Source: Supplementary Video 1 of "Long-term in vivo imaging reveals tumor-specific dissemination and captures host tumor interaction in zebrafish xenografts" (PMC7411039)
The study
The authors inject human cancer cells into the circulation of transparent zebrafish embryos about 48 h after fertilization, through the duct of Cuvier, and follow them live by selective plane illumination microscopy (SPIM) for up to 30 h at 33 °C. They compare a breast cancer line with a leukemic line.

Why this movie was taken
It is one of two whole-embryo overview movies, one per cell type. The file has no descriptive caption; from the colours and order of the text this is most likely the breast cancer line MDA-MB231, labelled with the red dye CM-DiI, in a Tg(kdrl:EGFP) casper embryo, whose vessels are green. Top: vessel channel; middle: tumour cell channel; bottom: merge, vessels green, tumour cells magenta. Head left, tail right. The yolk can be faintly visible in both channels. The printed clock runs from 0 to 16 h 44 min, about 4 min per frame; time zero relative to injection is not given. Scale bar length not stated (probably 500 µm).

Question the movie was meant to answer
Where are the injected cells in the embryo, and how do their positions and movement change over time?

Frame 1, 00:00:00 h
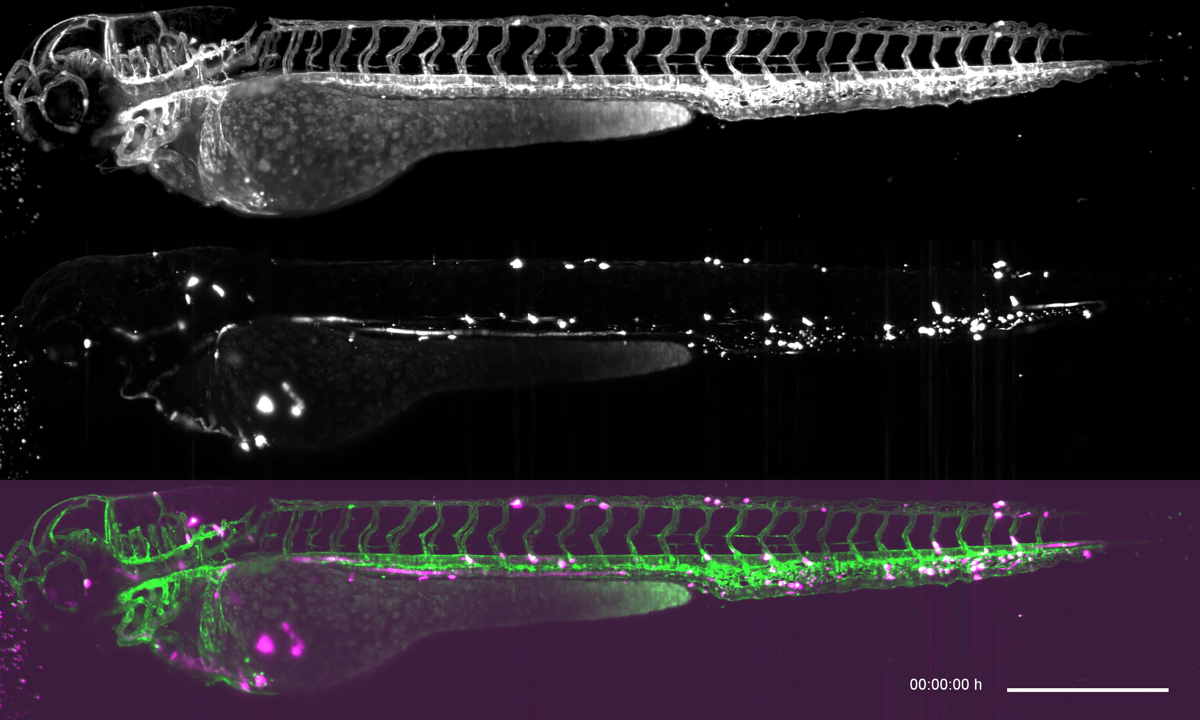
The embryo's blood circuit carries the human cancer cells, and kdrl:EGFP marks the endothelium lining it. Blood normally leaves the heart through the arch arteries and runs down the dorsal aorta. It then passes up the intersegmental vessels to the dorsal longitudinal vessel, or on into the tail, returning through the caudal vein plexus and cardinal vein. Cells injected into the duct of Cuvier, over the yolk, enter the heart first and can then be carried to any of these beds. The experiment asks where they stop, and whether they later move, leave the vessels or disappear.

The vasculature is already patterned, with regular intersegmental vessels and a dense caudal plexus. Dispersal has also happened: CM-DiI-bright bodies are concentrated in the tail plexus, with others near intersegmental vessel roots, along the dorsal vessel and in the head. This fits trapping in narrow vessels plus adhesion in the slow-flowing plexus, though one frame cannot separate these or prove arrest. Long thin tracks follow the trunk axial vessels, turn round the tail tip and wind through the duct of Cuvier and heart region; they are most simply cells carried in blood and smeared during imaging. Large deposits over the yolk are probably cells left near the injection site. The tail's many smaller puncta may be cell fragments, perhaps taken up by macrophages or scavenger endothelium, so not every signal is an intact tumour cell.

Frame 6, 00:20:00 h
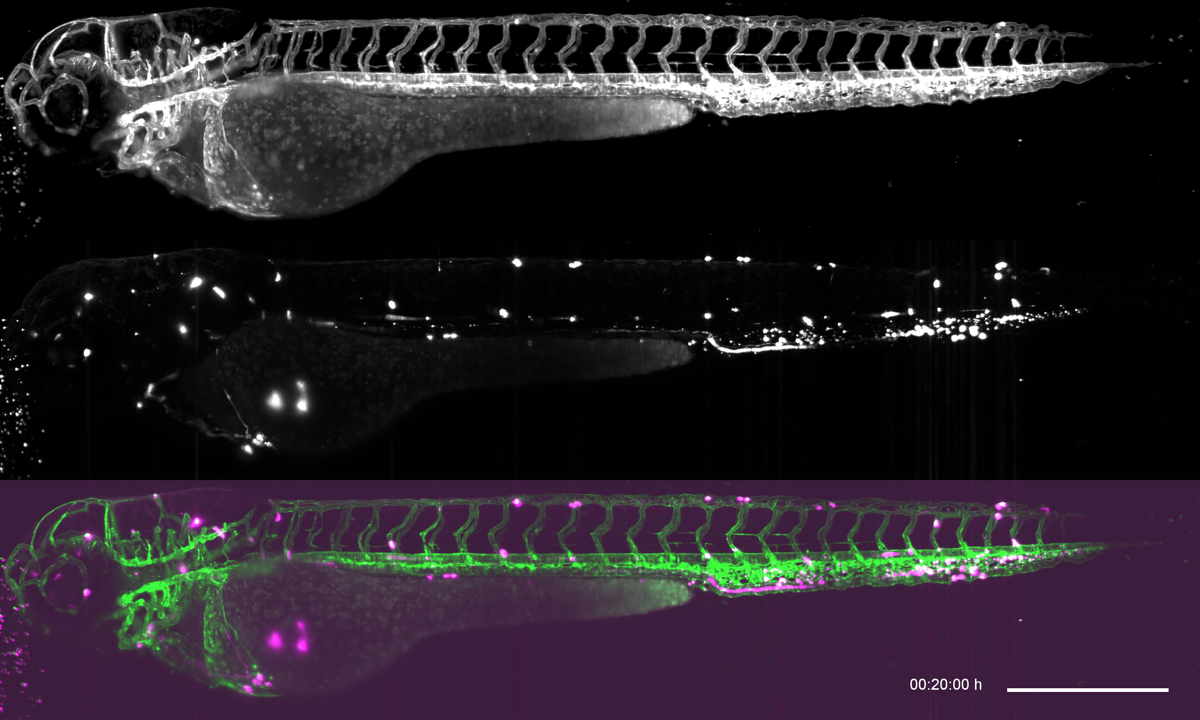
The circulation is still moving tumour cells while some lodge, so two populations are now separable. The CM-DiI streaks come and go within minutes along the trunk vessels, the duct of Cuvier, the heart region and the ventral caudal vein, which carries a long streak now. They are most likely cells carried by blood and smeared during imaging. Single passages cannot be followed at 4 min spacing.

Other cells hold their positions, including several along the dorsal longitudinal vessel and in the head. A cell that sat near a tail intersegmental root at 0:00 had climbed partway up the vessel by 0:08 and has since crept only slightly, and new cells in the head have stayed since about 8–12 min. Another sits at a trunk intersegmental root. Such stops suggest cells wedging in narrow branches, perhaps followed by adhesion; lasting arrest is not yet shown. The endothelial network looks unchanged. The pair of yolk deposits lies outside the flow but has drifted slightly tailward together, perhaps carried by movement of the yolk.

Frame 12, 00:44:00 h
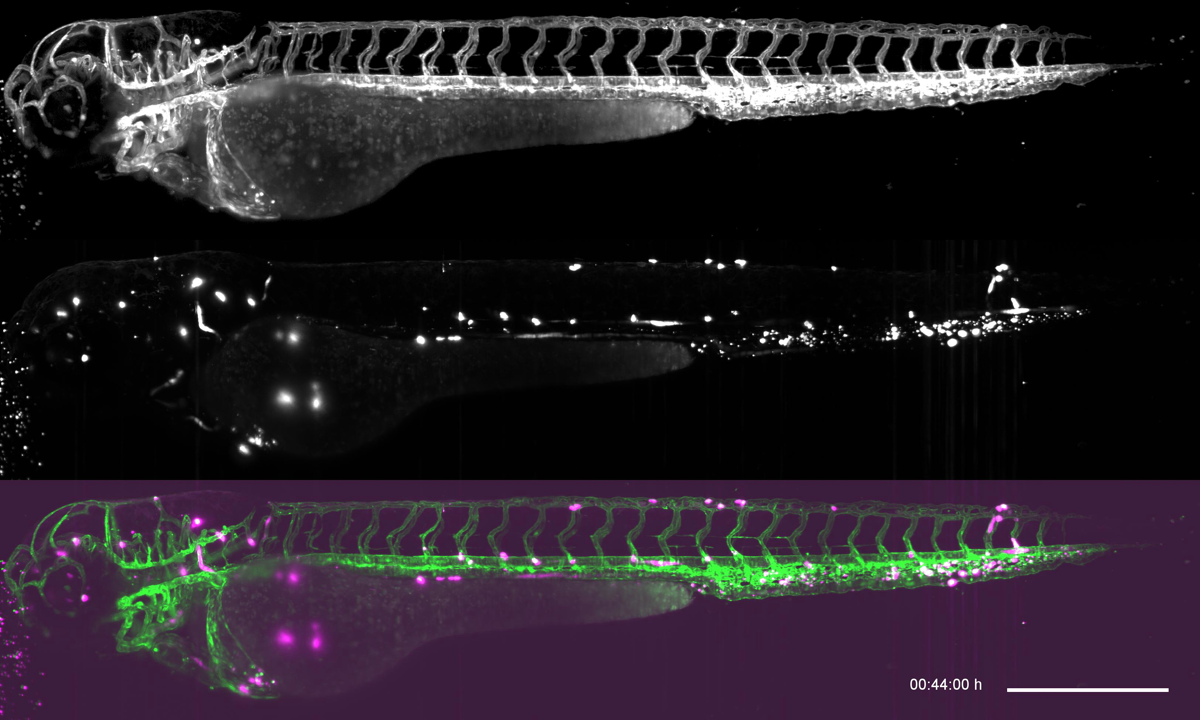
Wedging in the narrow vessels is proving reversible: some lodged tumour cells are let go again while others stay. The cell partway up the tail intersegmental vessel crept dorsally and paused, then was gone between 40 and 44 min; the last of the neighbours that had stopped in the posterior dorsal vessel was lost in the same step. One cell further forward in the dorsal vessel left earlier. This fits blood pressure pushing deformable cells through tight lumens before adhesion is firm, although the escape itself was not captured.

Other cells at intersegmental roots and in the dorsal vessel hold their places, and the head has gained several, so seeding continues. The caudal plexus keeps its many bright bodies, probably because slow flow and adhesion retain them. The long ventral venous streak had vanished by 28 min, and new streaks mark the trunk and tail vessels, the duct of Cuvier and the heart region, supporting traffic in blood.

The yolk deposits keep drifting tailward together, perhaps carried by movement of the yolk.

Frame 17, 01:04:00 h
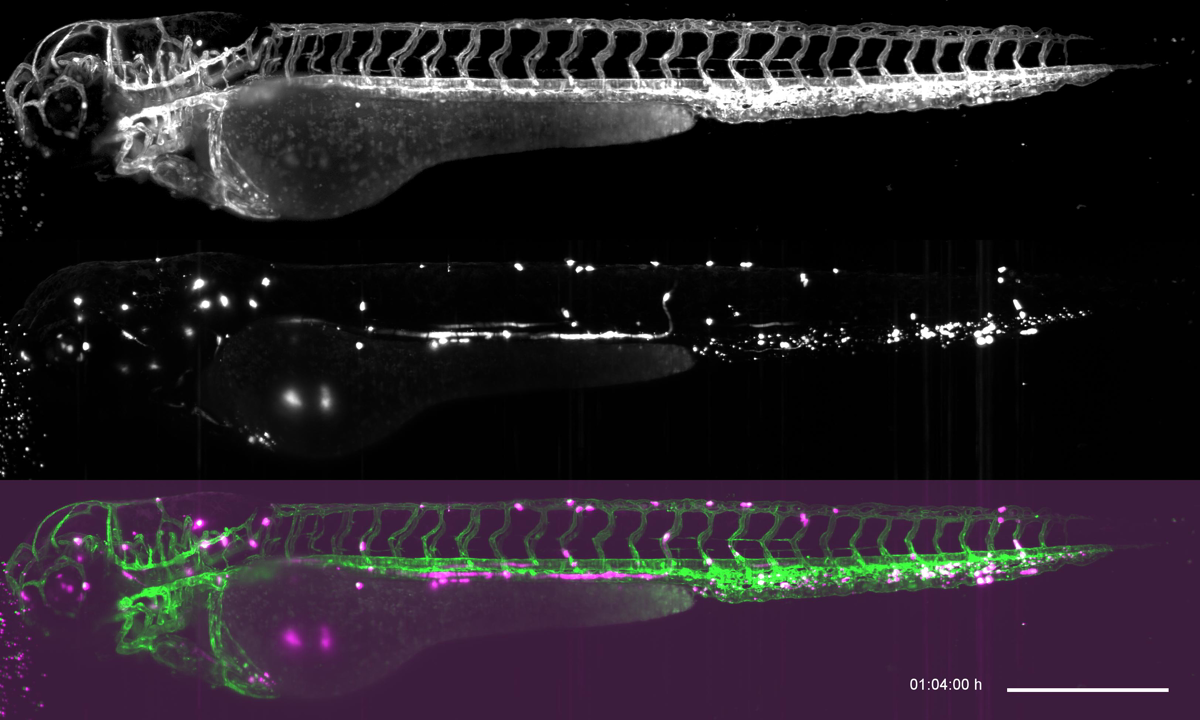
Blood is now recovering lodged tumour cells through the veins as well as delivering new ones. A CM-DiI track runs down an intersegmental vessel in the posterior trunk and continues along the ventral axial vessel, most likely the posterior cardinal vein. A fainter track marked the same branch at 48 min, so it is probably a venous intersegmental vessel draining cells back toward the heart, although the tracks alone do not show direction.

Most cells at the trunk intersegmental roots at 44 min have gone, while new cells occupy the dorsal vessel and head, fitting repeated release and re-trapping. Some dorsal cells have held their places, including a pair in the far tail whose sites have been filled since 0:00; the caudal plexus keeps its bright bodies.

The cluster by the duct of Cuvier has shrunk, perhaps feeding blood. Two blurred bodies seen over the upper yolk at 44 min have also disappeared, so those were probably cells in a deeper vessel; the lower pair remains.

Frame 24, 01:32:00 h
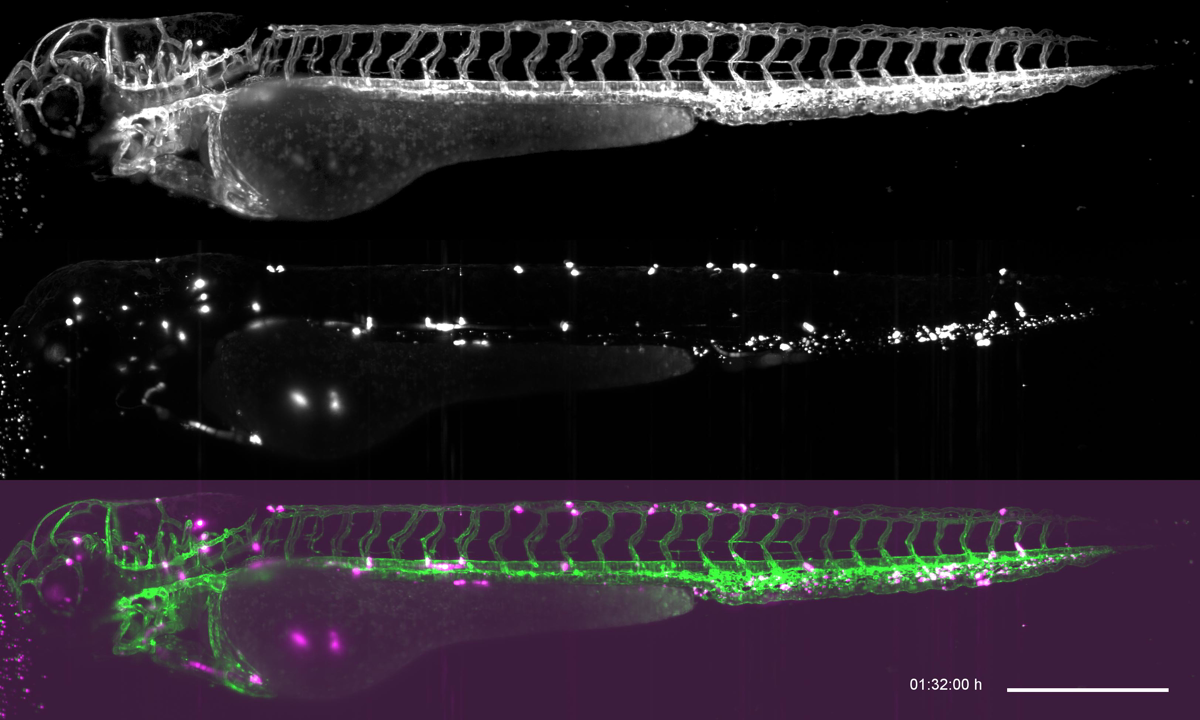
Some tumour cells now stay in their traps for tens of minutes, though release continues. One at a trunk intersegmental root has stayed throughout the interval, and another lodged at a tail root by 1:08 and has held since. A neighbouring trunk root, filled from 0:00 until 1:20, was empty at 1:24, filled again at 1:28 and empty by 1:32, so even about 80 min of arrest need not be permanent. Adhesion may be strengthening, but continued wedging would look the same.

Vessel geometry probably favours some sites: one dorsal-vessel position was empty at 1:12 but occupied again by 1:20, most likely by a new cell. Further back, cells have gathered into a small dorsal group, perhaps because those already lodged narrow the lumen.

Blood still carries cells: a ventral caudal-vein streak at 1:08 had faded by 1:12 and another marked that vein at 1:16, and a track now joins the lower duct of Cuvier to the heart region. It passes the shrunken deposit, which may shed some cells, but the duct normally carries cardinal-vein blood, so cells returning through the veins could make it equally well. The caudal plexus keeps its bright bodies, and the endothelial network looks unchanged.

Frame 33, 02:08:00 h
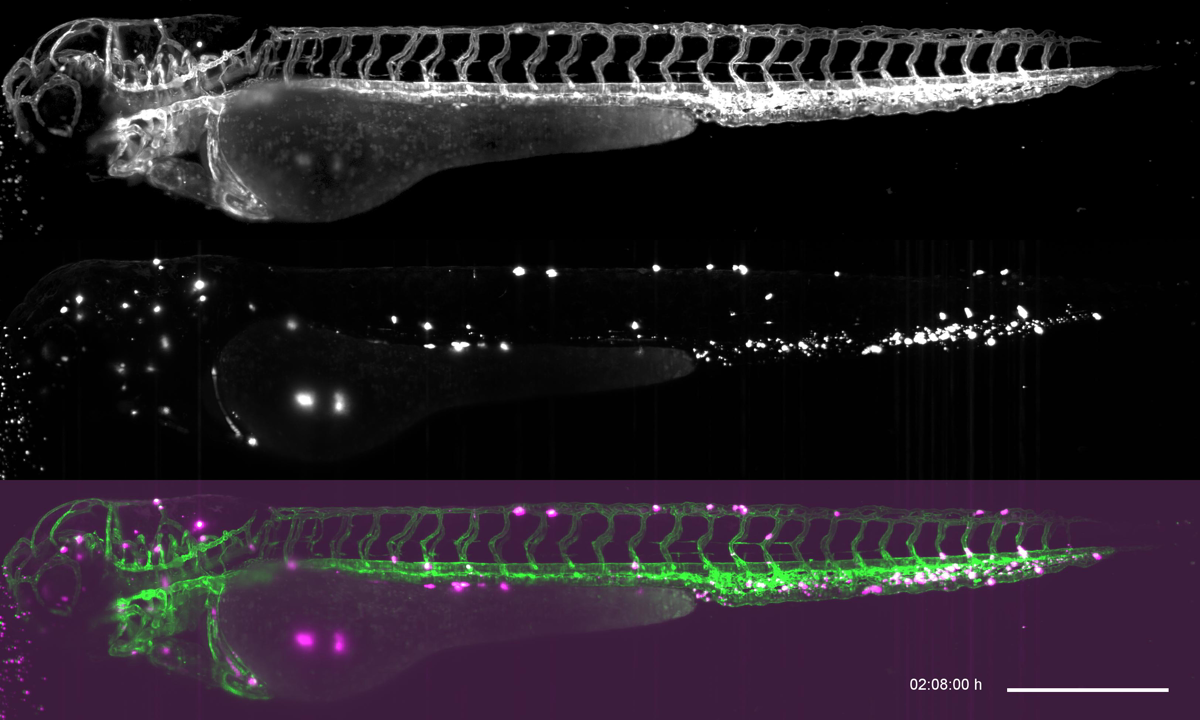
The tumour cells are still recirculating, and the duct of Cuvier now shows a return path. CM-DiI tracks at 1:52 and 2:08 follow its dorsal limb, which normally carries cardinal-vein blood toward the heart, and at 1:44 a long streak marked the ventral tail vein. The small deposit lies downstream of that limb, so venous return explains these tracks better than shedding from the deposit.

Retention depends on the site. Several dorsal-vessel cells kept their places, but the cluster at that vessel's front end dispersed, the long-held trunk-root cell is gone, and a transient group behind the head cleared by 1:56. More cells now sit at tail intersegmental roots and in the posterior plexus, probably because flow is slow and lumens narrow there.

One dorsal-vessel cell has shifted headward in small steps, by nearly one intersegmental spacing, toward a stationary neighbour. Blood pressure squeezing it along is the simplest explanation, though active crawling or replacement by another cell is possible.

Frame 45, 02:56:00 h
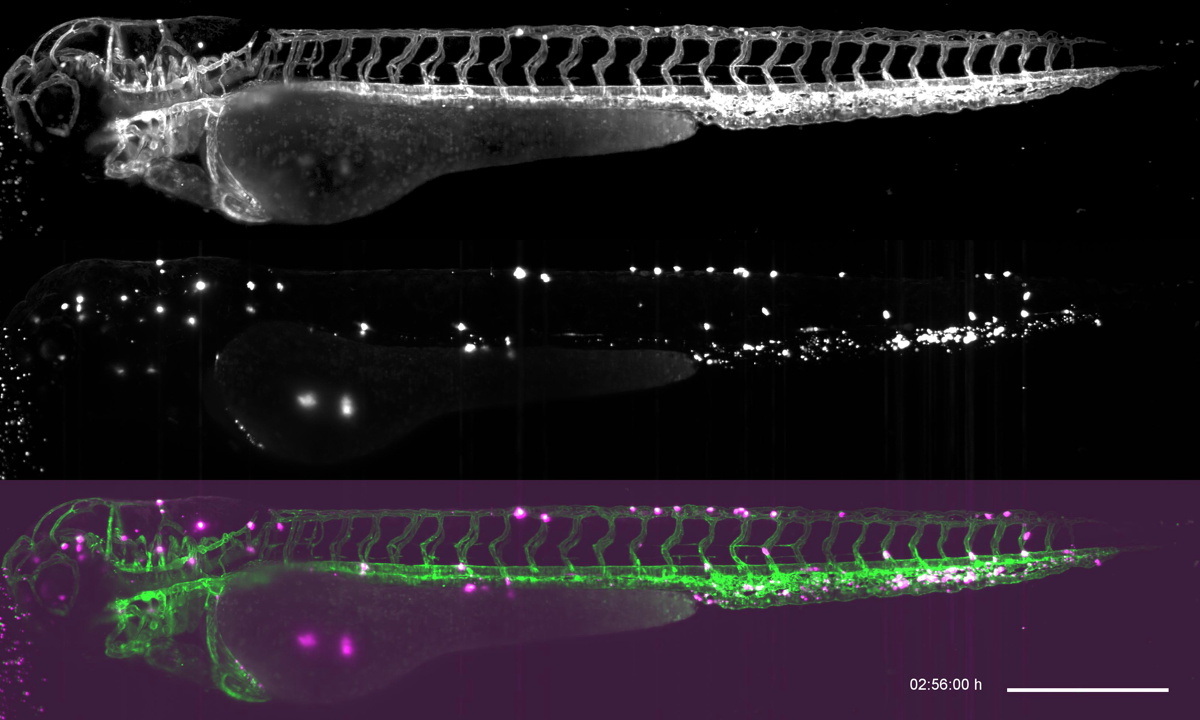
The blood circuit carries tumour cells back through the heart in a burst. At 2:36 CM-DiI tracks mark, in a single frame, a vein descending behind the head, the duct of Cuvier and winding paths through the heart and arch region; by 2:40 only the cardiac and head-vein tracks remain. Several cells, or one dispersing clump, probably passed within minutes. The bright body in the duct was gone by 2:16, so it was a cell or clump detaching or passing through; only small puncta persist along the wall, perhaps residue from injection.

Turnover stays fastest at trunk intersegmental roots, which mostly have different occupants now. In contrast, the mid-trunk dorsal vessel has gained cells, one of them lodged since 2:36, and the caudal plexus keeps its many bodies.

Some cells move without being swept away. The dorsal-vessel cell took a last step headward by 2:12 and has since held, still short of its stationary neighbour, while one in a tail intersegmental vessel has slid gradually toward its ventral root since about 1:24. Such stepwise motion makes replacement by new cells less likely, but pressure-driven squeezing and active crawling both remain possible.

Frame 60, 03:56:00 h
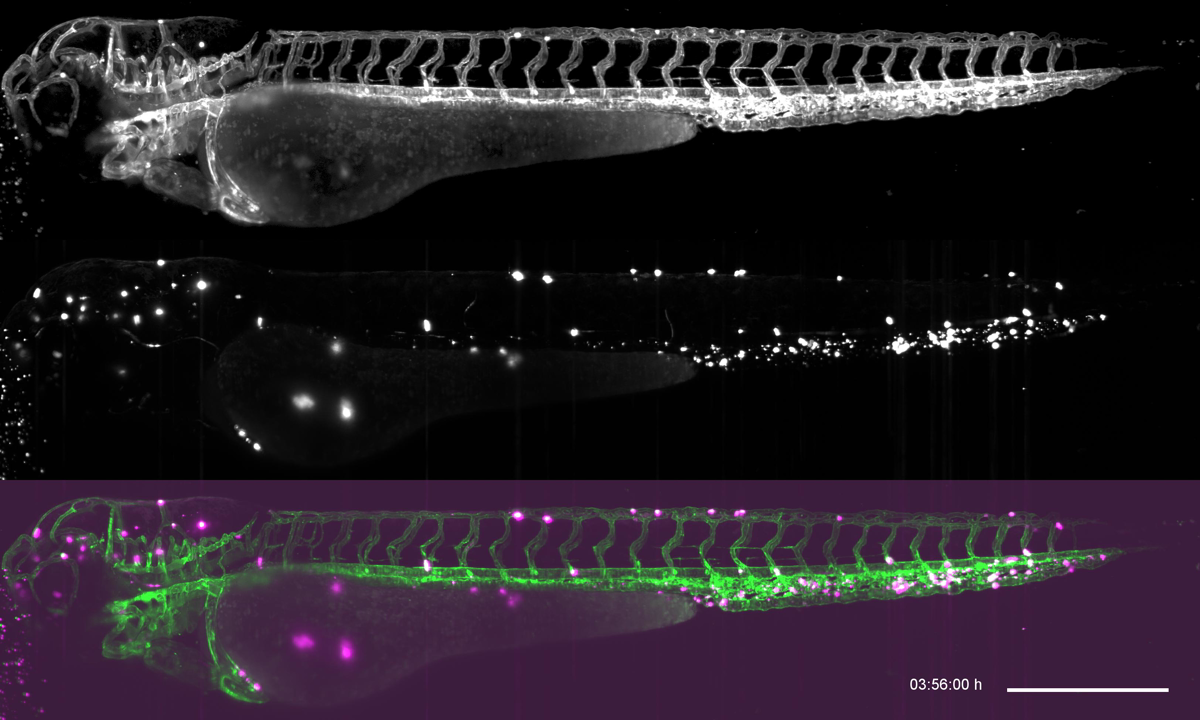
The circulation delivers tumour cells in bursts while a more settled population builds up. At 3:28 a CM-DiI track links the posterior dorsal vessel with an intersegmental vessel, showing that these narrow branches still carry cells. At 3:36 broad tracks loop behind the head and run between the lower duct of Cuvier and the heart, leaving only traces by 3:44; a clump or several cells probably passed through, perhaps after release upstream. The tail cell that had been sliding down its intersegmental vessel reached the plexus by about 3:40, over two hours after it set off.

Several mid-trunk dorsal-vessel cells have kept their places, including the one that crept headward and its neighbour, while others there have gone. A trunk-root cell held until 3:44, then vanished, and another root is now occupied. An hour of arrest therefore still need not mean firm adhesion.

Bright bodies have also gathered one by one along the lower duct since 3:04. This wide vessel makes wedging unlikely, so adhesion or sheltered flow is more plausible; the earlier puncta there may not all be injection residue. New blurred bodies over the upper yolk are probably cells in deeper or far-side vessels.

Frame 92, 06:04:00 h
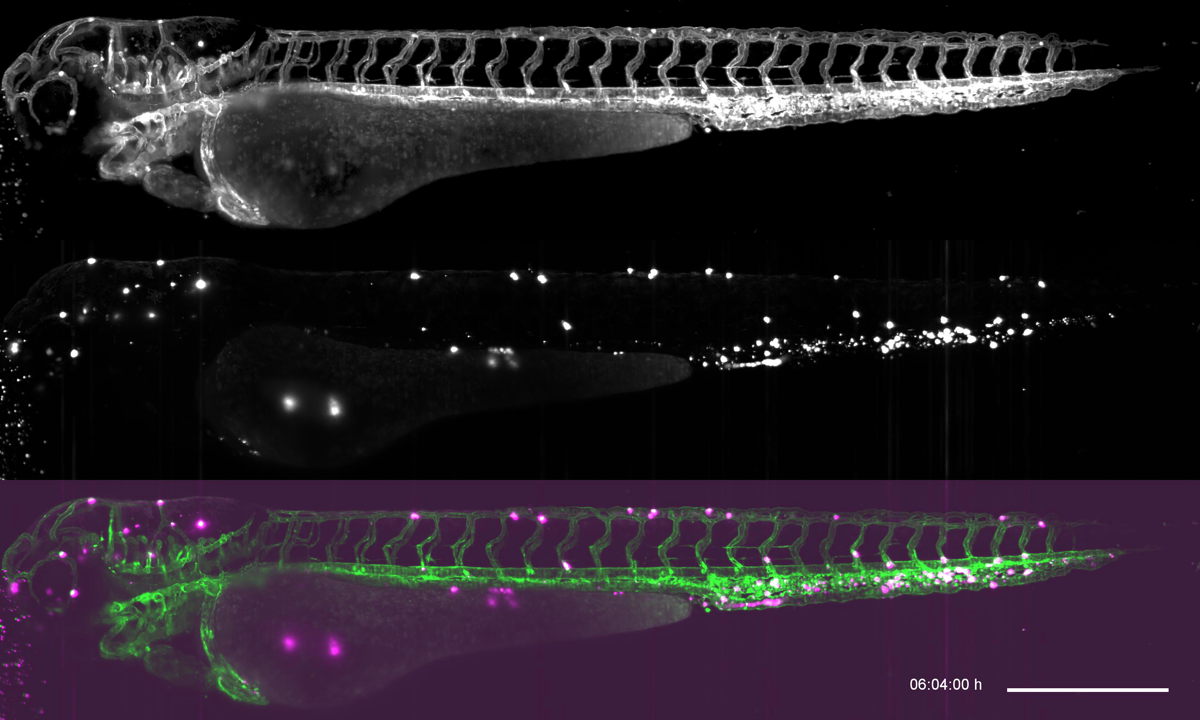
The tumour cells are still recirculating in bursts, but retention is becoming increasingly tied to particular vessels. At 4:16 CM-DiI tracks loop through the arch region behind the head, through the heart and into the lower duct of Cuvier. Further tracks mark the duct at 4:40 and 5:00, then the heart again at 5:20. Both are nearly clear at 5:44 and 6:04, so traffic may be slackening, though brief passages could be missed.

The bright bodies along the lower duct had largely gone by 4:40, so any adhesion I proposed there was weak or temporary; the remaining puncta may be fragments or residue.

Mid-trunk dorsal-vessel cells mostly kept their places for these two hours, and a new one lodged further forward by 5:20. More cells occupy tail intersegmental roots, while the far tail tip has lost its larger bodies and the head holds fewer. Wedging plus strengthening adhesion would explain this pattern, but the overview cannot show whether any cell has left a vessel. The endothelial network remains intact.

